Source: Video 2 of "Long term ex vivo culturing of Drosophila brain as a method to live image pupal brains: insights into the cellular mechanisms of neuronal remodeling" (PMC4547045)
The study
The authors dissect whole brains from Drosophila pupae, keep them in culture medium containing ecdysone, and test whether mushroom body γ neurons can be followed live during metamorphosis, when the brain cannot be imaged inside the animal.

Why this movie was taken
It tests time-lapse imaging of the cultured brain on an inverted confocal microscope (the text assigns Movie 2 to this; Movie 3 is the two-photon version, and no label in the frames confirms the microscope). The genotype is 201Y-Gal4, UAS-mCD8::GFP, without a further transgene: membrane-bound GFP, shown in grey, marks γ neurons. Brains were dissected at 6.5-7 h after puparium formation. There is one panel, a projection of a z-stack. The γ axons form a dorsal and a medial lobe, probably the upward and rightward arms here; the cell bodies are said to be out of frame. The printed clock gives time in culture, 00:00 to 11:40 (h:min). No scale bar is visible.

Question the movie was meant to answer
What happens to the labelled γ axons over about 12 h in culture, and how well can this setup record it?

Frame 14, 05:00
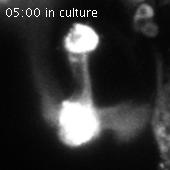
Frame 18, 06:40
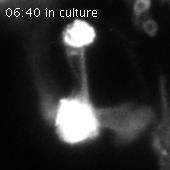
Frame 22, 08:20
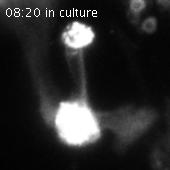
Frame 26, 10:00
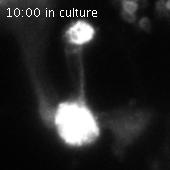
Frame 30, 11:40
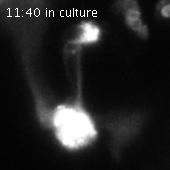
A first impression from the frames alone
The round dark patch in the dorsal tip marks the place where the lobe later opens and is lost. Seen: a dark patch lies in the lateral tip from 00:00, is largest and roundest at 03:45-04:35, and meets the lateral edge as a notch at 05:00. The same side becomes speckled (07:30-08:20), and the lateral half is nearly gone by 11:40. The patch nearly vanishes at 02:55, so viewing depth affects it. Known: astrocytes infiltrate γ lobes and leave axon-free holes before clearance. Inference: a pre-existing glial entry site may seed regional loss, so clearance would spread from a nucleus and not occur uniformly. An unlabelled axon core or a concave tip could give the same picture.

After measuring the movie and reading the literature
Dim lobe patch not shown to predict loss
A darker patch in the tip of a fly memory-centre nerve lobe is real and lies on the side that is lost later, but it fades in between, and a broad dim tip also appears in the one brain whose axons do not prune, so it is not shown to mark where clearance starts.

What could not be tested comes first: there is no glial or alpha'/beta' label and no z-stack, so what fills the patch is unknown, and there are too few brains to ask whether patch position predicts loss.

During metamorphosis the larval branches of mushroom body gamma axons are cut up and removed. The first reader saw a dark round patch in the lateral tip of the dorsal lobe and proposed that glia enter there and seed later loss of that side.

The patch is there, most compact at 03:45-04:10, and the lateral tip does disappear between 08:20 and 11:40. The link between them is not shown. Dim area drops from about 290 px to 65-78 px at 06:15-07:05, while the lateral tip is still nearly full width. It also nearly vanishes at 02:55, straight after a duplicated frame and the largest jump in the movie, which fits a change of focus or position. Against my reading, a dim spot returns at frames 20-24 at nearly the same place in the tip, so one structure hidden for a while by depth is not excluded.

A dim centre or cap at the start is seen in 4 of 4 201Y brains (Videos 3 and 6 are one recording). In Video 3 it is central and is largely broken up by about 02:00, before the lateral side dims from about 04:40. In the one EcR-DN brain, which does not prune, the upper tip stays at 0.61-0.71 of the lower tip. That is a broad cap rather than a compact hole, so it shows only that a dim tip need not lead to loss. I read the patch mainly as tip shape and labelling seen in a clipped projection (about 60%).

Lateral-first loss may be real: 3 of 3 pruning brains, 0 of 1 EcR-DN. The ratio is not monotonic, reading 0.88 late in Video 3 and above 1.2 in the Video 5 remnant, and in Video 2 the medial area grows as the lateral area vanishes, so displacement contributes. The paper already reports a lateral axon breaking first in one clone.

Astrocyte-filled holes in this lobe at 6 h are published (PMC3897647; PMC7988174) and remain the main rival for the compact patch (25%).

Verdict: patch and late lateral loss seen; continuity not confirmed; seeding interpretation not supported, though not excluded. Two-colour imaging in depth across many brains would decide.

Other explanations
1) Astrocyte infiltration hole as main cause of the compact 03:45-04:35 patch (25%). For: fixed brains at 6 h APF have FasII-negative spherical holes filled by astrocyte processes in the dorsal lobe (PMC3897647; PMC7988174). Against: a dim tip also occurs in 1 of 1 EcR-DN brain, and the patch fades rather than enlarging. EcR-DN in neurons does not prove that glia stay out. No glial label.
2) Glial entry as nucleus of regional loss, the reader's claim (8%; a subset of rival 1). For: same side, and a spot returns at nearly the same place before retraction; in Video 5 a dim centre precedes lateral loss. Against: low point at 06:15-07:05; in Video 3 the hole is central, is largely broken up by puncta by about 02:00, and the lateral side dims only from about 04:40.
3) Unlabelled alpha'/beta' core (within a; not separable). For: central position. Against: no marker here.
4) Pure clipping artefact (below 5%): a dim tip is also visible in the less clipped Figure 4C and in two-photon panels.
5) Lateral loss only from tilt or displacement (25%): displacement measured; lateral dimming in 2 of 2 other pruning brains is against it as sole cause.

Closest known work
Nearest, opened (passages): PMC3897647, Hakim et al. 2014. Same: 6 h APF, gamma dorsal lobe, spherical holes, filled by astrocyte extensions. Differs: fixed, glia labelled; passages read do not follow a hole to later regional loss.
PMC7988174, opened (passages): glia-filled hole-like structures at 6 h APF, absent in orion mutants. Differs: fixed.
PMC4547045, source, opened: lateral before medial axon in one clone.
PMC10565233, PMC12864445: not opened, abstracts only.
Six searches gave no paper tracking an early hole to the site of first loss. What is left as new: only a possible whole-lobe lateral-to-medial order of loss.

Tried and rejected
Core/rim ratio gave 1.41-1.45 for Video 3 at 00:10-01:10 although a dark centre is plain, because the mask swallowed base and stalk; not used for Video 3. It is reported for EcR-DN (0.91-1.19) because it goes against my reading. Ray-based hole detector finds the Video 2 patch but misses the visible Video 3 hole, so low scores in other movies prove nothing. A refined detector returned no output. Hull-based dark area includes stalk and was replaced by a check, whose 'minimum' positions sometimes lie at the tip base. Tip-to-stalk offset rises in EcR-DN too (1.4 to 14.2 between frames 6 and 35), so it is not evidence for lateral loss. Videos 3 and 6 are one recording (correlation 0.98-0.99 at matched frames), counted once.

